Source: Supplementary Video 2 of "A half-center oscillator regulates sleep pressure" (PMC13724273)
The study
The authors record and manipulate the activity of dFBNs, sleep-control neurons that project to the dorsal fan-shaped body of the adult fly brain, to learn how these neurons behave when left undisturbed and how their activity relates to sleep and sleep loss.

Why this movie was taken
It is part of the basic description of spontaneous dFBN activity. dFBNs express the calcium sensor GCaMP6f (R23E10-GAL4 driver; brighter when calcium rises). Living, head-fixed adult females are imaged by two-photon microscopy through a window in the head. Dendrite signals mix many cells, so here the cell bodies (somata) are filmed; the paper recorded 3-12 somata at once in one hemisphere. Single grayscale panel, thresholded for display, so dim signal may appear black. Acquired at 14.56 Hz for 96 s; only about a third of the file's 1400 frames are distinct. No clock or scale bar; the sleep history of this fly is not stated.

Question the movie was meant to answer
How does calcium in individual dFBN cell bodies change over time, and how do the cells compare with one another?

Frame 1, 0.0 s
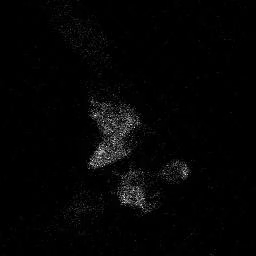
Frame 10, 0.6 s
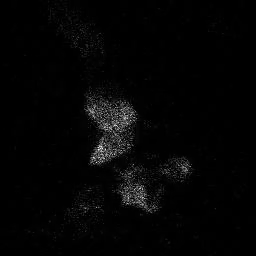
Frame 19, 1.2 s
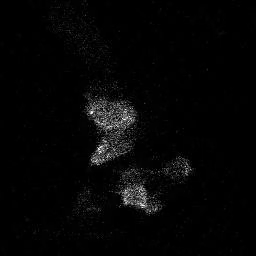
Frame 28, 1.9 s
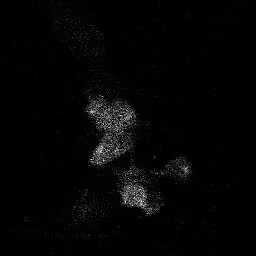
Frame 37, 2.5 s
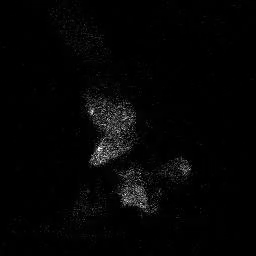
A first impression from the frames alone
One dFBN cycles at roughly 0.4 Hz while touching dFBNs do not. Seen: the upper territory brightens and dims about 30 times in 96 s, typically every 2 to 3 s. The waist to the flank sharpens when it is bright and fades when it is dim, and the wedge and flank do not follow. Established: a cell can burst rhythmically through its own slow channels or through inhibition from a circuit. Inference: either this cell differs from its neighbours, or they can all cycle but only this one is in the cycling state now. The second reading would make rhythm a recruitable state rather than a cell type, and a pooled dendritic rhythm could then come from a few cells.

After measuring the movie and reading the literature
One sleep neuron pulses; its neighbours do not
In a cluster of seven fly sleep-control cell bodies, one brightens and dims roughly every 2.5 seconds while the two packed against it do not, which is real calcium activity and is already the source paper's own finding.

What this movie cannot test comes first: one fly, one hemisphere and 96 s, with no synaptic block and no sleep record, cannot show why a cell cycles or whether the role moves between cells.

What is seen is clear. One of seven separable cell territories is rhythmic. The cell body at the top of the packed mass brightens by about half and dims again every 2.5 s or so, with a spectral peak at 0.42 Hz in both halves of the movie and far above noise of matched short-term memory. It is a loose rhythm: intervals vary (CV 0.34), amplitude halves for some seconds near 60-72 s, and the autocorrelation at one period is only 0.25.

Neither of the two cells packed with it follows. Between the upper cell's peaks and troughs they change by about 1.5%, and none of the other territories is locked to it. I also asked whether they cycle on their own at another phase. With isolated transients masked, none does. Injecting the upper rhythm into their traces shows the limits of this negative: at full strength it is found in 97-100% of trials in all six; at half strength always in flank, wedge and right, but in only 43-73% of trials in the lower and dim cells; at a tenth, never. Most neighbours are not silent: flank, wedge and lower A each give one isolated transient, lower B and dim about three.

Motion is unlikely. Displacement of the other cells explains 4-5% of the upper cell's variance and leaves 89-95% of its rhythmic power. Registration that included the flickering cell removed more, 32%, probably by bias. Repeated frames and saturation are excluded. Dim structures beside the cell pulse with it, so a second overlapping rhythmic cell remains possible.

The reader's observation is therefore confirmed. Of its two interpretations, a cell that differs from its neighbours now is shown; a recruitable state is untested. The idea that pooled dendritic rhythm could come from few cells is the paper's own conclusion: somatic signals are on average uncorrelated, and a handful explain about two thirds of dendritic variance. Supplementary Table 1 lists 0-2 slow-rhythm cells per hemisphere, median 1. The paper attributes the rhythm to mutual inhibition across the midline; the dendritic movie, too sparsely decoded for 0.4 Hz, shows only weak left-right anticorrelation. Figure images were unavailable and only legends were read. Nothing in the observation is new; interest is low.

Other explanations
1) Motion or focus: about 4%. Against: displacement of the other cells explains 4-5% of upper-cell variance and leaves 89-95% of band power; +53% in the upper cell vs about 1.5% in the flank and wedge. For: registration including the upper cell explains 18% and leaves 68% of band power, probably because the flicker biases registration (inference). Axial motion was tested only indirectly, through the unchanging neighbours.
2) All somata share the rhythm: under 3% at full amplitude (detected in 97-100% of injections in each of the 6 other territories). A weak version (under 30% of upper amplitude) in any neighbour, or half amplitude in the lower and dim cells, cannot be excluded.
3) Two rhythmic cells overlap in the upper territory: about 15%. For: left knob and dim structures share the rhythm nearly in phase. Against: parts of one cell or its neurite are simpler (inference). The paper allows 0-2 per hemisphere.
4) Cycling is a recruitable state: about 15%. For: amplitude wanes and returns. Against: no handover, 0 of 6 neighbours start cycling in 96 s; this is weak evidence over so short a time.
5) Purely cell-intrinsic pacemaker: about 10%; the movie cannot tell, the paper argues for the circuit.

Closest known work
PMC13724273 (source, opened): same movie, same finding, same inference that few cells dominate the dendritic rhythm. Left as new: nothing in the observation; only the untested idea that the cycling role could move between cells.
PMC5779612 (opened), nearest other paper: R2-dFB-helicon loop as a relaxation oscillator, UP and DOWN states in helicon cells. Differs: other cell type, and no 0.4 Hz rhythm in single dFBN somata in the passages read.
PMC5704022 (not opened; abstract start): 7-10 Hz LFP oscillation in sleeping flies; different signal and frequency.
Searches in checks gave nothing closer.

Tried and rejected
Antiphase rhythm in the wedge (suggested by PCA component 2): no locked component and no rhythm of its own. Neighbour transients timed by the upper cell: phase random over 9 events (p 0.87); upper brightness at those events p 0.063, so a weak link is not excluded. Motion as source. My earlier statement that all other cells carry at most 1% locked amplitude was too strong: lower C is 2% with a null limit of 2.6%. Order note: the paper was opened before most measurements, so these were not blind to it.

